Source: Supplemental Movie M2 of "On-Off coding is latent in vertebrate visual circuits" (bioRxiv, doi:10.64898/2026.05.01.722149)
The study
The authors image light responses in the eye and brain of living zebrafish larvae (6-8 days post fertilisation), and use drugs and mutants to test how responses to light increments (On) and decrements (Off) arise.

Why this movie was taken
It compares manipulations of receptor systems that could carry On signals from photoreceptors to bipolar cells. Bipolar cell terminals in the inner plexiform layer of the retina express a synaptic GCaMP calcium sensor, filmed by 2-photon microscopy. Four labelled panels: top left, control (Ctrl); top right, AP4, blocking group III metabotropic glutamate receptors including mGluR6 (mGluR block); bottom left, homozygous mutant for the glutamate transporter EAAT5b (eaat5b-/-); bottom right, TBOA, broadly blocking these transporters (eaat block). Drugs were injected into the eye. Each panel is a stimulus-averaged recording in greyscale; mid-grey seems to be baseline and brighter higher calcium, but this is not stated. The square at each panel's top left shows the full-field white light stimulus (white on, black off). Light steps last 3 s; playback is given as 3x real time. No clock or scale bar.

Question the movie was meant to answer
How do terminals at different depths respond to light on and light off in each condition?

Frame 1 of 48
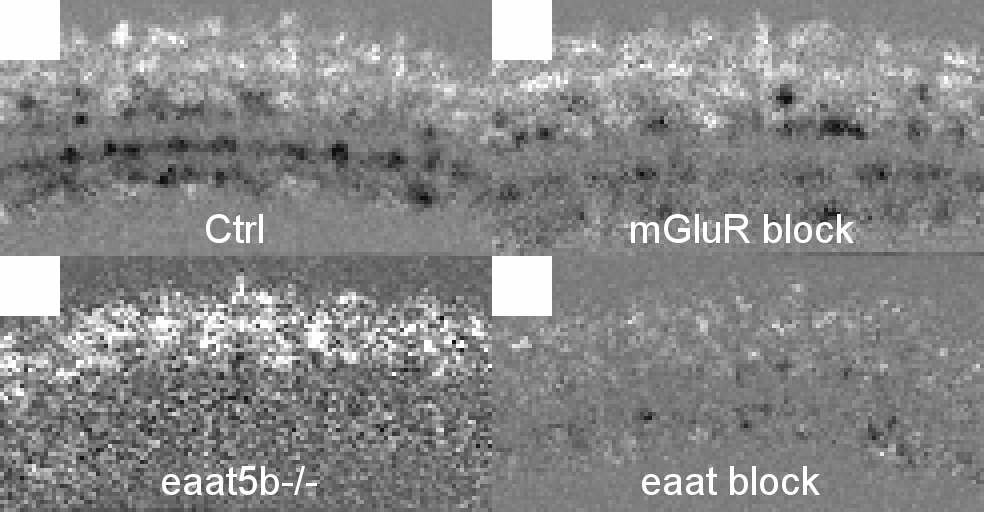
Bipolar cells carry photoreceptor signals to the inner plexiform layer, where calcium entry at their terminals drives glutamate release; the synaptic GCaMP reports that calcium. From other work, cones release glutamate in darkness. Ionotropic receptors make this excitatory for Off bipolar cells, whereas On cells invert it, through mGluR6, which closes TRPM1 cation channels, or through EAATs, whose glutamate-gated chloride conductance holds the cell hyperpolarised. Light lowers glutamate, releasing On cells from this inhibition and withdrawing drive from Off cells. The manipulations ask which inverting route On terminals need.

The stimulus marker reads light on, yet the control terminals look as they should in darkness: calcium is high across a broad upper band and below baseline in discrete terminals lined up in deeper strata. Probably the light has only just come on, and calcium and GCaMP have not yet relaxed. That would make the upper band the Off layer, toward the bipolar somata, and the deeper rows On terminals; the next frames will test this.

Under AP4 the same polarity persists, with suppressed deep terminals still visible. The eaat5b mutant keeps a strong upper band, but its deeper layer shows only noise without clear suppressed rows. With TBOA, both signals are weak, though a few suppressed deep terminals remain.

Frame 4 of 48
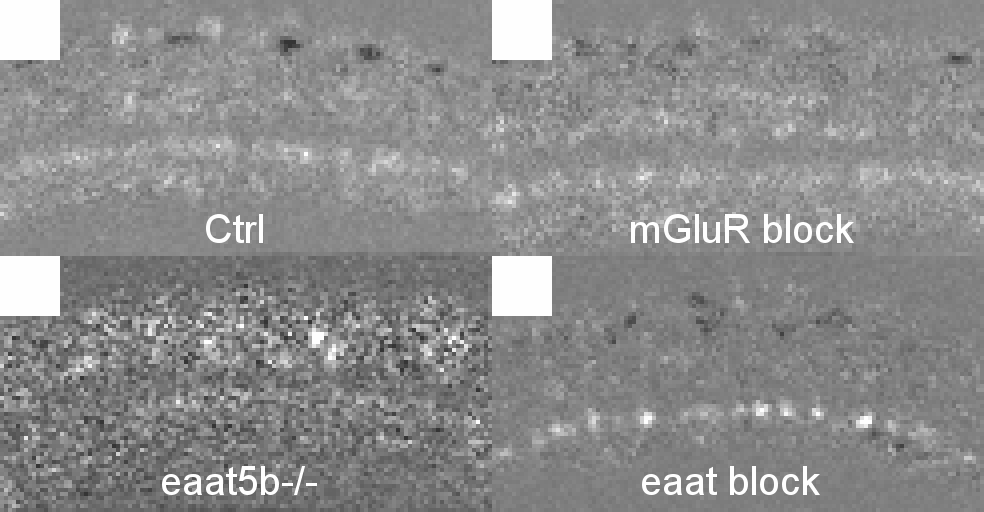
The On pathway is now answering the light, which supports reading frame 1 as a lag after light onset. Control deep terminals climb from below baseline, through it, to a raised row. The upper band meanwhile loses most of its calcium, and a few outermost terminals fall below baseline, as expected when cones cut glutamate release and Off cells lose drive.

Under AP4, On terminals still rise in a deep row and more patchily at mid-depth, so these responses do not need mGluR6 if the block is complete; EAAT-gated chloride channels closing is the likely alternative.

With TBOA, one row of discrete deep terminals switches on strongly, already clear before the control row is, while other strata stay near baseline. An EAAT-independent input, probably mGluR6, may serve that stratum. The eaat5b mutant's upper band fades later, and a faint deep row emerges, so some On signalling probably survives without EAAT5b.

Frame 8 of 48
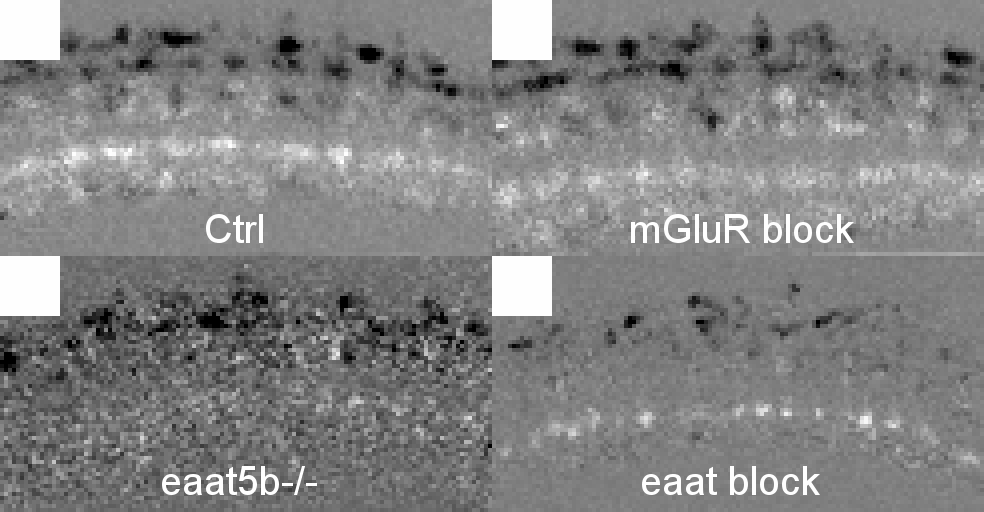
Off bipolar terminals are now being silenced, while On terminals have largely reached a sustained level. In control, the outer strata drop steadily below baseline, from a few terminals to a nearly continuous band, whereas the deep On row brightens early and then holds. Calcium entry raises GCaMP quickly; the slower Off decline probably reflects calcium clearance and sensor unbinding after cone glutamate falls (a related synaptic sensor, SyGCaMP2, unbinds over about 300 ms, PMC4848346).

AP4 leaves both responses intact: Off terminals darken about as far and as fast as control's, still short of their floor, and On terminals stay raised at mid-depth, among a few suppressed ones, and in the deep row.

The eaat5b mutant's Off band swings from above to below baseline, so its cones still signal light. Its faint deep row rose at the same stratum as control's On row but has already lost at least a third of its peak. The mutant's On signal is thus weak and transient rather than absent, pointing to a partial deficit downstream of cones.

Under TBOA, the deep row peaked early and dims slightly, perhaps through adaptation or amacrine feedback. Only sparse Off terminals are suppressed; excess synaptic glutamate may blunt the fall they detect.

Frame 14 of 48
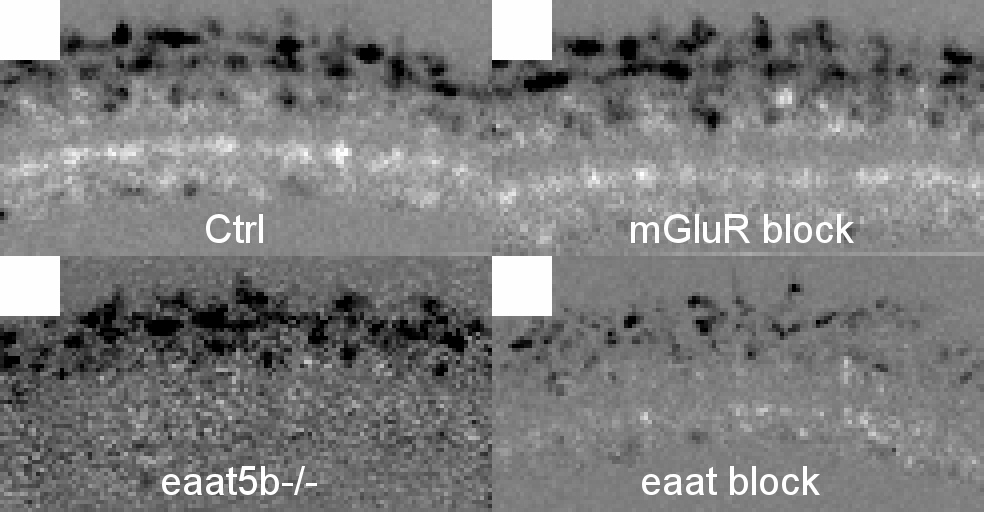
As the light continues, the On pathway splits into sustained and partly transient responses. On terminals in control and under AP4 hold their deep row, so calcium entry there continues without mGluR6 (if the block is complete). Under TBOA the deep row has fallen to about half its peak elevation, losing its bright puncta, and has levelled off since about frame 11, while weak signal appears at mid-depth on one side. The EAAT-independent input therefore seems to support a response with a strong early transient, with EAAT-gated conductance probably helping to sustain it. Alternatively, glutamate build-up or stronger amacrine feedback could truncate it, since TBOA acts throughout the retina.

Off terminals keep losing calcium, most strikingly in the eaat5b mutant, where scattered suppressed terminals become a nearly continuous band. The mutant's weak On row has decayed almost into the noise, an early decay resembling that under TBOA. Under AP4 the Off decline also continues into mid-depth. TBOA Off suppression spreads to more terminals but stays weak. A few control terminals below the On row also fall below baseline, so Off-type responses are not confined to outer strata; in other zebrafish recordings, low-pass Off terminals are likewise dense in the deepest layer (PMC4848346).

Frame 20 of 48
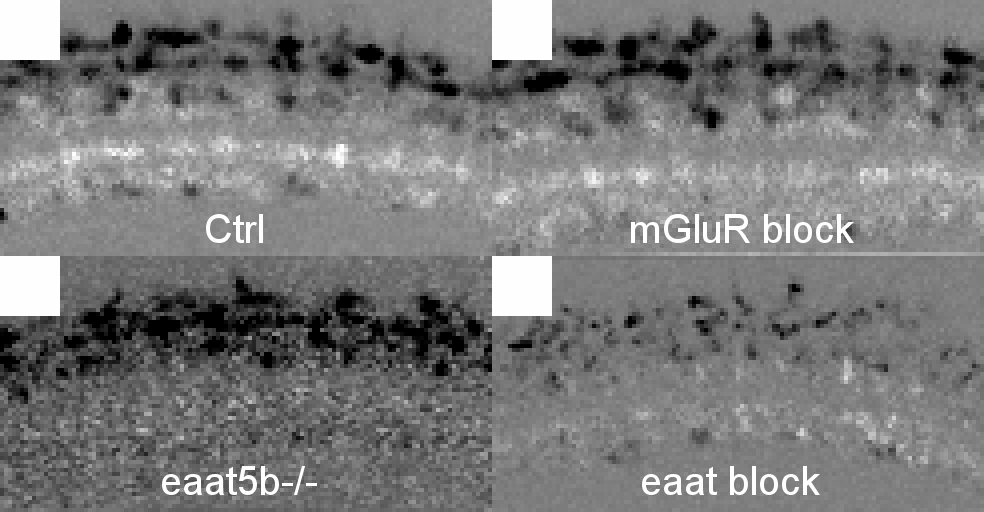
The retina is now close to a steady state in light: cone glutamate release has presumably settled at a low level, and most terminals are holding their response.

Control and AP4 Off terminals stay suppressed, and their On rows persist with little dimming. On terminals can therefore sustain calcium entry through the step under mGluR block, as L-type channels, known from other work to inactivate little, would allow.

In the eaat5b mutant, Off terminals are still losing calcium, and gaps between suppressed boutons fill in. Slower cone output could explain this late fall. Slowed glutamate clearance is less likely, because losing EAAT5b speeds rather than delays On-response onset in the electroretinogram, arguing against a high-capacity uptake role (PMC11288666). The noisier panel may be scaled differently, so its depth should not be compared with control. A faint On row persists when the stratum is taken as a whole, at roughly half its early contrast; an early peak followed by this remnant argues against a merely delayed response.

Under TBOA the deep row holds at its reduced level, strongest in a patch on one side, and a mid-depth spot persists, so the remaining On drive is not purely transient. A few terminals just below that row become more clearly suppressed, resembling the deepest Off-type terminals in control.

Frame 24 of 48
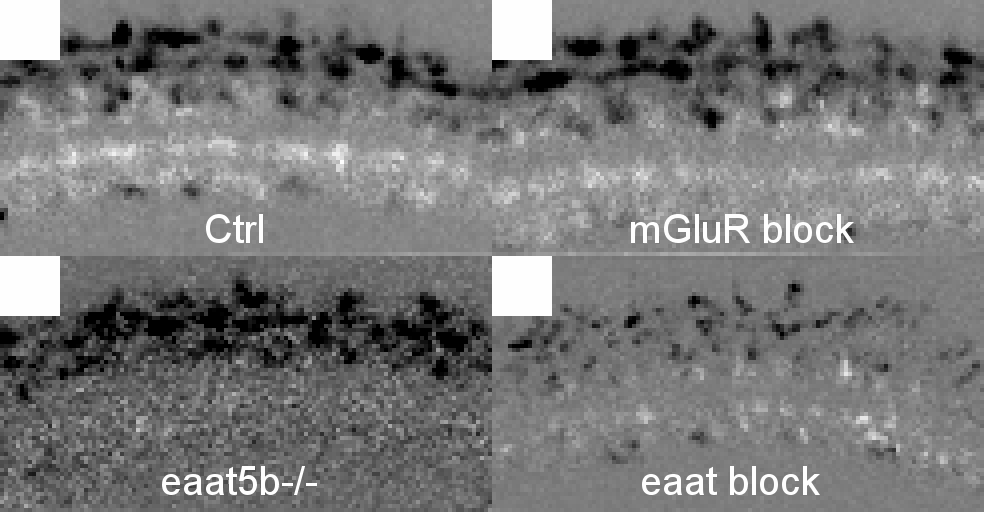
The retina is holding its light-adapted state, with the light still on. Control Off terminals stay suppressed and the deep On row persists, so those On cells keep admitting calcium throughout.

Under AP4, Off suppression also holds, and the deep On row has kept an almost constant level from frame 8 until a frame or two ago. It dips slightly only now, as control's row does to a smaller extent, just before the light ends; temporal smoothing of the averaged response could carry the coming shut-off back by a frame. AP4 On terminals therefore sustain their response about as well as control's, at mid-depth too, which gives no sign that mGluR6 is needed for holding it.

The eaat5b mutant's Off terminals have stopped losing calcium overall, so their slow decline has probably reached its floor. Its On stratum stays only slightly raised, hard to see bouton by bouton but consistent along the row.

Under TBOA, the surviving deep On spots are steady, especially the cluster on one side. Some EAAT-independent drive thus appears sustained, unless the TBOA block is incomplete.

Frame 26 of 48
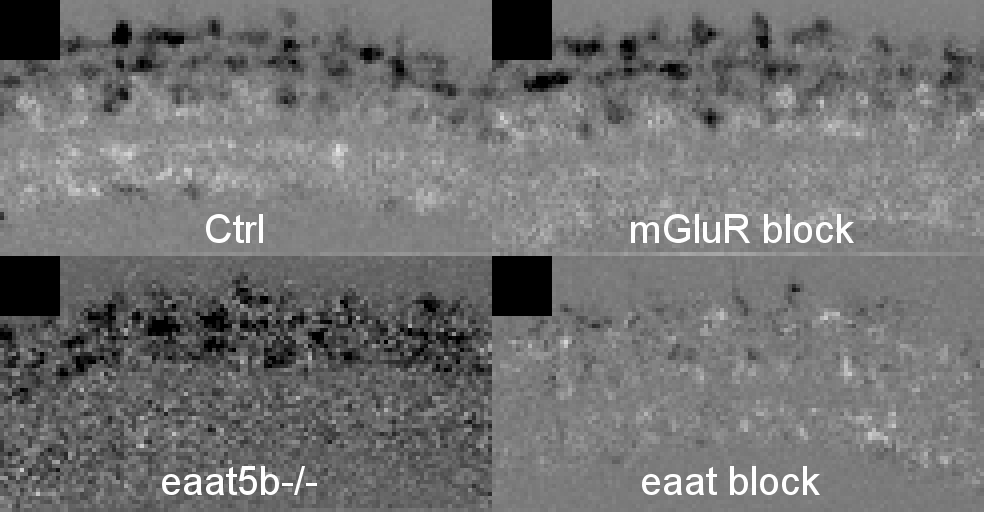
The light has just gone off, and cones are presumably raising glutamate release again, which re-excites Off cells and closes down On cells. Calcium moves only a little in the first dark frame and clearly by the second, a short lag like the one inferred at light onset, although smoothing of the averaged recording would blur its exact length.

Control On terminals lose calcium unevenly: the bright row falls quickly, while patches just beneath it persist. Off terminals begin recovering but mostly remain below baseline.

Under AP4, the deep row sinks into a diffuse haze while mid-depth On spots hold. This shutdown again needs no mGluR6 if the block is complete; glutamate reopening EAAT-gated chloride conductance could produce it.

The eaat5b mutant's Off band breaks up as its terminals recover, so cone signalling of darkness reaches them. The slight calcium elevation left along its On stratum disappears at the same time, as expected of residual On terminals.

Under TBOA, most Off suppression vanishes and scattered outer terminals already exceed baseline, perhaps simply because they started less suppressed. The deep row fades too, except for the cluster on one side, so an EAAT-independent route, probably mGluR6, may help switch it off.

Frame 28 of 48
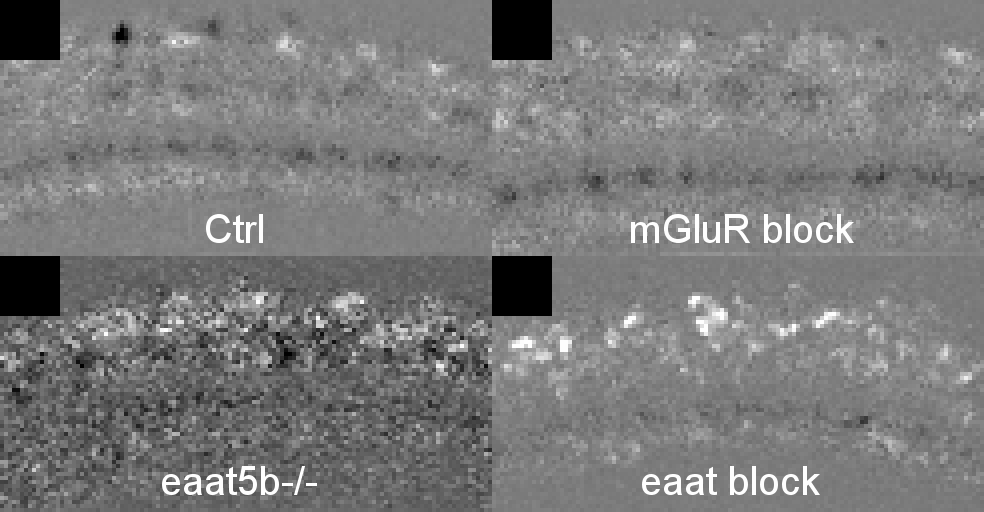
The retina is now signalling darkness: as cones presumably raise glutamate release, Off terminals regain calcium and On terminals fall below mid-grey. That grey behaves like each terminal's average over the light-dark cycle, so lying below it means less calcium than average and does not by itself show active inhibition.

Control Off terminals lose their suppression over two frames, and a few outermost ones overshoot while one stays silenced. The main On row becomes a line of low-calcium terminals, but a thin row just beneath stays raised. That row may hold slower On terminals, joined by the deepest Off-type ones, whose suppression has lifted.

Under AP4, On terminals also sink in discrete spots, so the return to the dark state survives mGluR block; EAAT chloride conductance could supply it. TBOA leaves a weaker row, consistent with a partial mGluR6 contribution, and its Off terminals rebound first and most strongly relative to their light response, perhaps because cleft glutamate is cleared poorly.

In the eaat5b mutant, the outer Off terminals rebound before the inner ones. A faint low-calcium row runs along the stratum that rose at light onset, so some On signalling survives without EAAT5b.

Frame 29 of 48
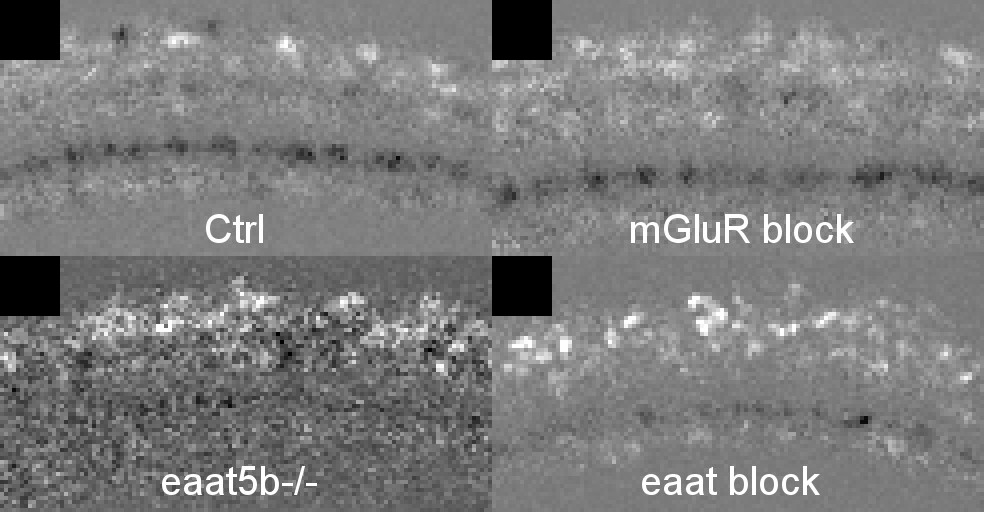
On terminals continue to lose calcium as darkness goes on. In control, the deep row resolves from a diffuse shadow into discrete low-calcium boutons. Calcium probably keeps falling because voltage-gated channels close faster than calcium is cleared and GCaMP releases it. The thin raised row just beneath fades, which favours slower On terminals over Off-type ones there, although a brief Off-type rebound could look similar.

AP4 terminals darken almost in parallel with control, so neither the strength nor the timing of this fall obviously needs mGluR6, assuming full block. Under TBOA the row darkens less and mostly in patches, with one strongly suppressed bouton; its overall response is smaller, but it has completed a similar share of its fall. In the eaat5b mutant, the weak On stratum has already reached its low level and holds it, so its residual On signal is small but not slow.

Off terminals gain calcium in control, under AP4 and most clearly in the mutant, and the silenced outer control terminal is recovering. TBOA Off terminals, first to rebound, have nearly plateaued.

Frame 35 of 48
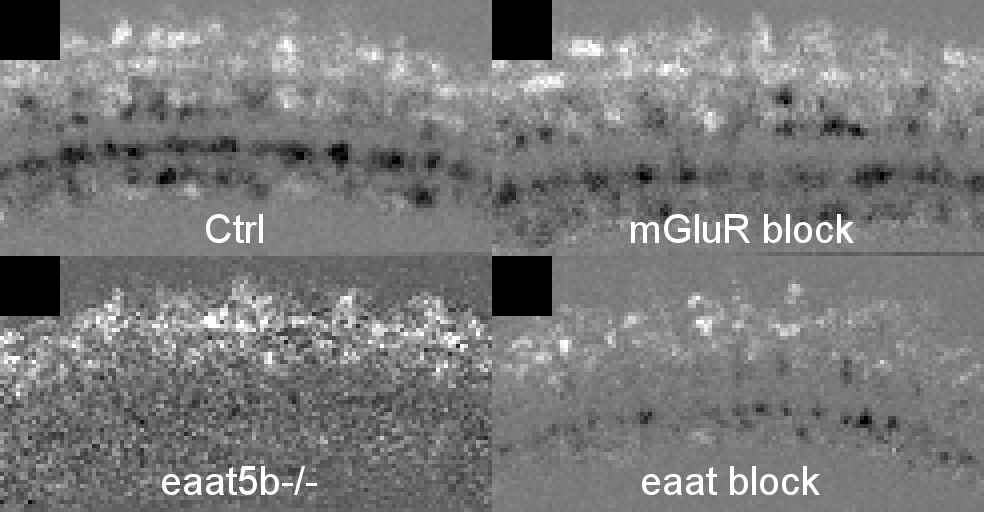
Darkness is now shutting down On terminals in stages: the main deep row fell first, and slower strata follow. In control, boutons just beneath that row pass from raised to strongly suppressed, and others at mid-depth sink too. This strengthens the slow-On reading, though a few neighbours stay raised and may be Off-type. The delay probably reflects slower calcium clearance or slower closure of On drive.

Under AP4, mid-depth terminals also become suppressed while the deep row completes most of its remaining fall, so this late phase does not obviously need mGluR6 if block is complete.

Under TBOA, patchy suppression becomes a row of discrete boutons, nearly complete by about frame 31. This is as quick as in control relative to its smaller size, so it gives no sign of a slower inverting route. Its Off terminals fade steadily, so their rebound was a transient peak; receptor desensitisation by lingering glutamate or amacrine feedback could explain this.

Control and AP4 Off terminals hold or gain calcium. The mutant's Off band fills in as inner terminals recover. Its individual deep spots are lost in noise, but the On stratum as a whole stays low, so residual On signalling remains supported.

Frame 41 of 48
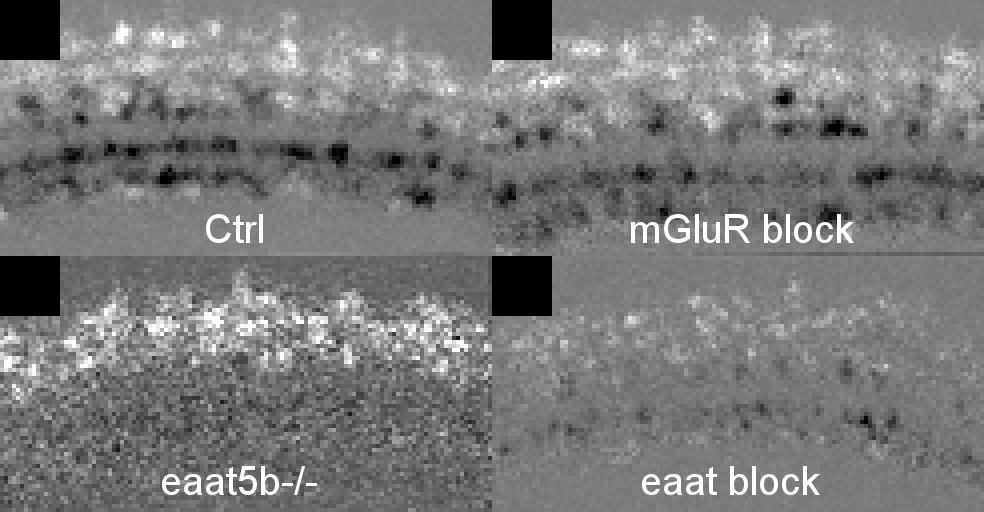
The retina is approaching a dark steady state, and the conditions now differ mainly in how well they hold it. Control On terminals stay below baseline and Off terminals stay raised with little change, as expected if cones keep releasing glutamate. Under AP4, mid-depth On terminals deepen slightly and the deep row holds, so sustained suppression does not need mGluR6 if block is complete.

Under TBOA, Off terminals drift back towards baseline, having lost most of their early rebound. The deep On row gives up only a modest part of its suppression and remains strongest in the cluster on one side. The dark On state is therefore largely sustained, while the Off response is transient; lingering glutamate desensitising Off-cell receptors, or amacrine feedback, could produce that asymmetry.

The mutant's Off band becomes nearly continuous as its inner terminals keep gaining calcium. This slow rise matches its slow fall in light, consistent with slower cone output or altered inner-retinal inhibition; slow glutamate clearance is harder to reconcile with the faster On onset reported in these mutants (PMC11288666). Its faint On stratum stays slightly low, without distinct boutons.

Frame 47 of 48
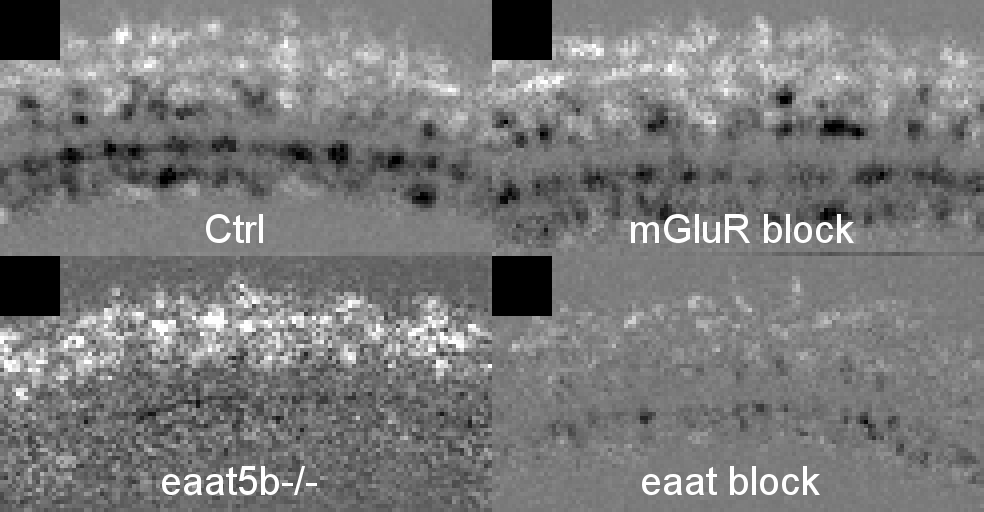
The retina has nearly settled into darkness, and the eaat5b mutant's On signal is easier to see: a thin line below baseline sharpens in its deep layer. It lies in the same stratum that rose weakly at light onset and dropped when the light went off, so it probably marks residual On terminals that have stayed low throughout darkness, served by mGluR6 or another transporter such as EAAT7, which shares On dendrites with EAAT5b (PMC11288666). The line is more continuous than boutons would be, and slight tissue movement along the stratum border, perhaps also behind new thin streaks in other panels, could exaggerate its sharpness. The On deficit therefore remains large, but it is not complete.

Control and AP4 terminals largely hold their opposite polarities, so sustained On suppression still does not need mGluR6 if block is complete. Under TBOA, Off terminals stay weakly raised, while a sparse deep On row persists beyond the cluster on one side. Some dark inhibition of On cells thus persists, through mGluR6 or incompletely blocked EAATs.

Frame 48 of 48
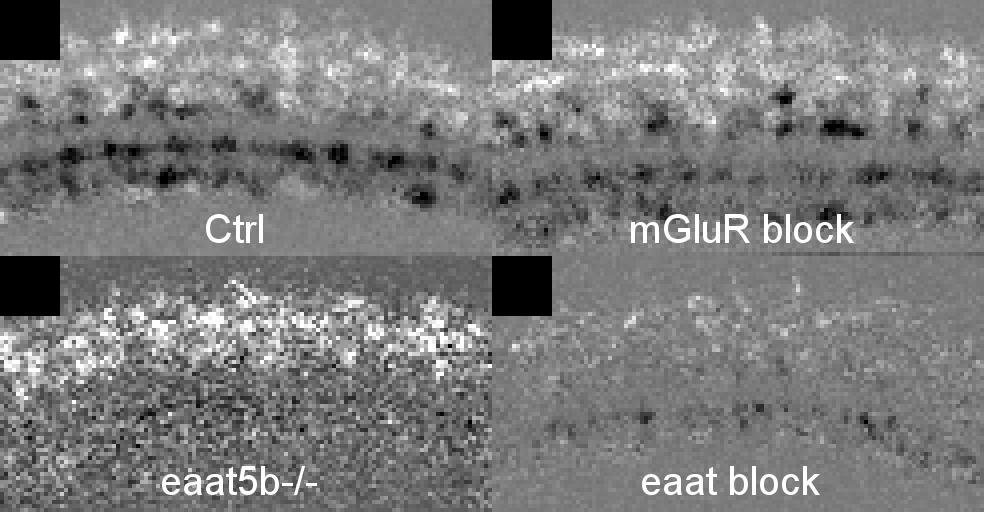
The retina is holding its dark state, with little change. Control and AP4 terminals keep their opposite polarities, although AP4 On suppression eases slightly, and TBOA terminals keep weakly raised Off signals above a sparse suppressed On row.

The mutant's thin deep line looks more broken in a noisier frame, but the stratum as a whole is still low. Together with its rise at light onset and drop at light off, this supports a small residual On signal rather than tissue movement alone.

Across the cycle, blocking mGluR6 spares both On and Off responses if the block is complete. Losing EAAT5b leaves strong Off responses with an On row reduced to roughly a third of control's, relative to each panel's own Off response, and decaying early in the light. EAAT5b therefore probably carries much of the On drive here. Other work weights the routes differently: in electroretinograms, mGluR6b loss removes most of the On wave (PMC11536201), while EAAT5b loss has a milder effect than losing EAAT5b and EAAT7 together (PMC11288666). Under TBOA, the early-peaking deep row suggests a further route, probably mGluR6, unless some transporters escaped block.

